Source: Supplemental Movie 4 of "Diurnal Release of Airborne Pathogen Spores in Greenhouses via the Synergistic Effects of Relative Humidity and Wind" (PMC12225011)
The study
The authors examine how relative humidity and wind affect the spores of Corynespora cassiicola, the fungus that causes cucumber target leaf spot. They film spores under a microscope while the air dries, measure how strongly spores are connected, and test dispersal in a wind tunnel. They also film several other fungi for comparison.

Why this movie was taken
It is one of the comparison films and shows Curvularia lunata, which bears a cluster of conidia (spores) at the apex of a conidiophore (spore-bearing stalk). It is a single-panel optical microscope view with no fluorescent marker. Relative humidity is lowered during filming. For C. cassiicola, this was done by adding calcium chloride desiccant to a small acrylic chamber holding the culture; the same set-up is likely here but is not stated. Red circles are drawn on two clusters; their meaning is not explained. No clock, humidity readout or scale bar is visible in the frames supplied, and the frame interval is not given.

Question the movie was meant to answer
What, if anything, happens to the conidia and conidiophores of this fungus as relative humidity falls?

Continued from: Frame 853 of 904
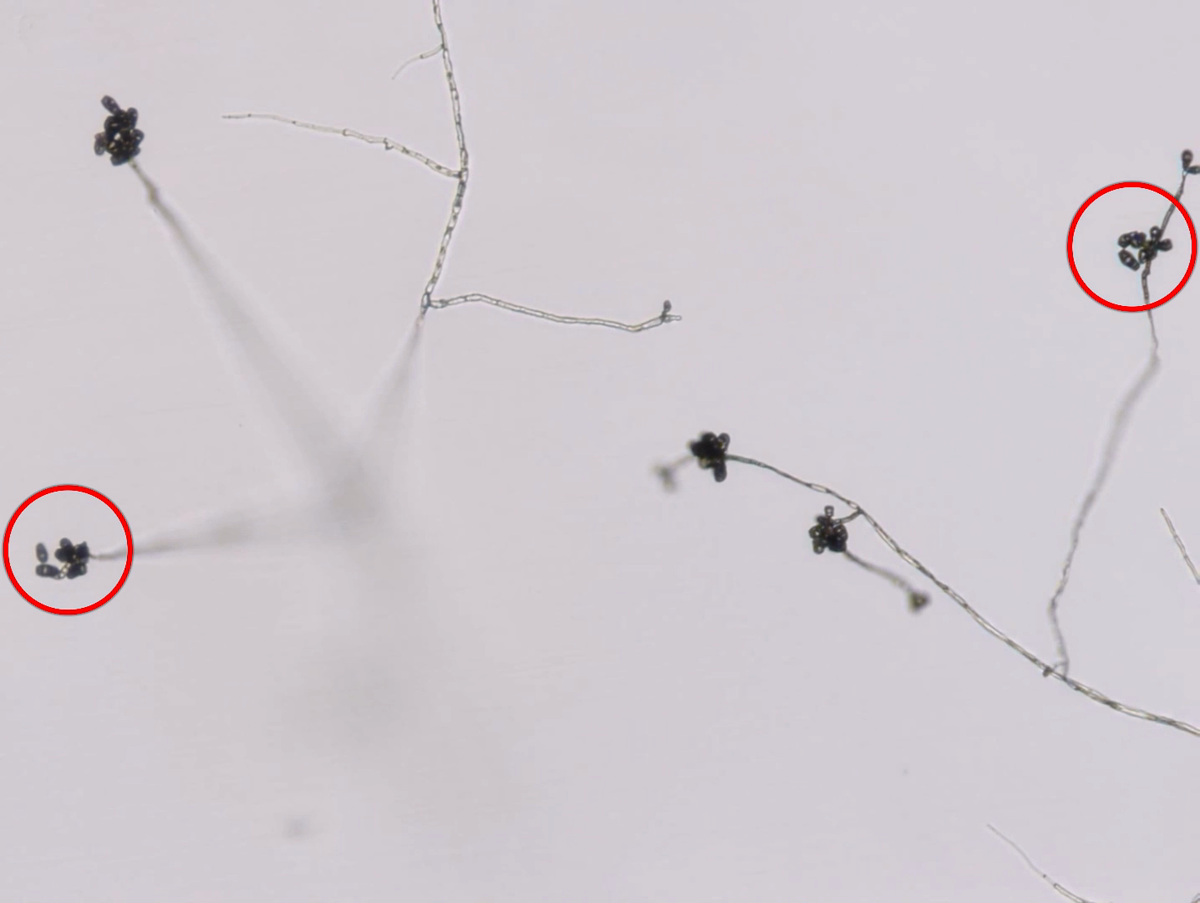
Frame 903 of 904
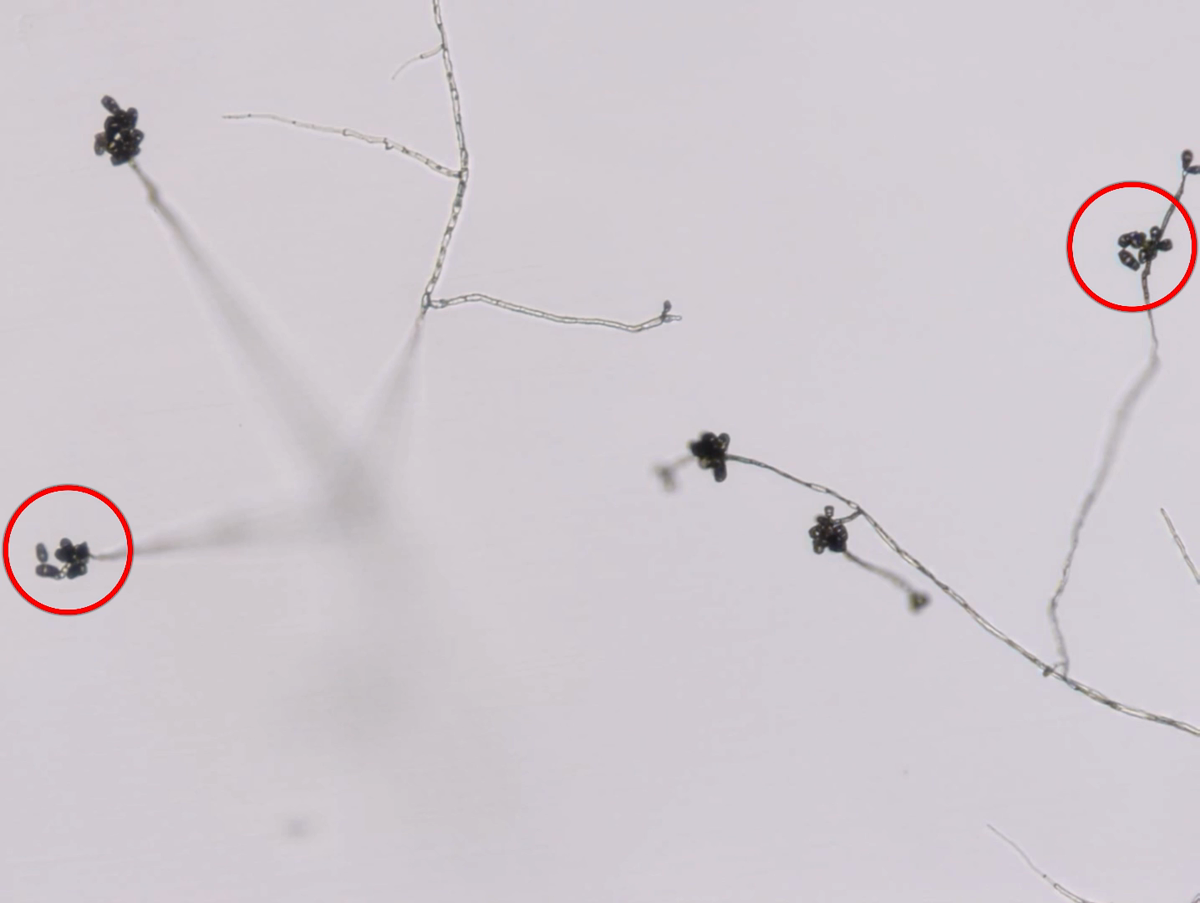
The fungus stays in its deformed shape to the end of the film, with almost no further bending or turning. The terminal spore group beyond the lower central head keeps the position it reached in the last step, and the left circled head's gap stays at its new width, so that step was lasting rather than a momentary deflection. The right circled head's stalk remains bowed and banded, and its outer lower conidium stays set apart at its stalk end.

Drying therefore seems to have acted in stages: an early optical change in the hyphae, a long quiet phase with slight creep, fast bending of stalks followed by darkening of conidia, a sudden parting of outer spores in the left circled head, a brief partial recovery, and renewed drying that slowed to a plateau. Probably the walls shrank or buckled unevenly as cells lost water, then stiffened or equilibrated with the air.

Both circled heads end with conidia separated from the core but still resting against a neighbour. Drying has thus loosened the heads, and in the left one probably broke an attachment, without carrying any spore off in nearly still air. Whether such spores leave more easily in wind would need airflow measurements.

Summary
Curvularia lunata carries melanised conidia in heads on thin aerial conidiophores, so water loss can act on both stalks and spores. By frame 115 the hyphae had lost their glowing outline and become banded, probably as a surface water film evaporated. Heads then held nearly steady to frame 467, with only slight bowing of the right stalk and new banding of the central hypha by 457. From about frame 469 stalks bent separately: the one below the lower central head swung toward the main hypha, and the right circled head's stalk bowed. Conidia dulled and darkened from about frame 491.

Between frames 531 and 533 the left circled head suddenly split: two outer conidia stayed put while its core jerked toward the stalk. Stalks and conidia then partly recovered together until about 563–577, before drying past their earlier state. That gap never closed, and it widened to frame 853. In the right circled head an outer conidium drew apart gradually from about frame 611. No spore was carried away.

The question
The movie answers largely. As humidity presumably falls, conidiophores bend and hyphae buckle or band (compare 457, 525 and 635), conidia darken, and heads shrink and open. The abrupt split of the left head, with outer spores motionless, is best explained by a broken contact, probably a spore attachment. The right head's slower opening is less certain. In this paper's films of C. cassiicola (Movie S1) and Alternaria alternata (Movie S5), described as showing spore release, a gap likewise opens inside the drawn circle while the freed spore stays in view, so the circles here probably mark release sites. Projection hides the actual scars. Without a humidity readout, clock or constant-humidity control, neither a threshold nor humidity as the cause is established.

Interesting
1. Conidia darken one by one, some regain gloss during the brief recovery, then darken again. Background light rises slightly meanwhile, so dimming is not the cause. Walls may wrinkle, or gas may form inside. Unmelanised Venturia conidia are often wrinkled when dry and swell in suspension (PMC9867426). I am confident of the darkening and its partial reversal, unsure of the cause. Image single spores by cryo-SEM at set humidities.

2. Two stalks and several heads reverse together around frames 533–577, which favours a brief rise in humidity over one stalk twisting. Shakes of the culture come just before the main bending (465) and near the changes at 527, 547 and 601, so chamber handling may have changed the air; that link is a guess. Repeat with logged humidity and planned dry–wet cycles.

3. The left head's split survives the partial recovery, unlike bending and darkening. Drying may therefore turn reversible shrinkage into irreversible loosening, leaving spores resting in place for wind to take. The persistence is clear, the wind step untested. Apply controlled airflow before and after the split.

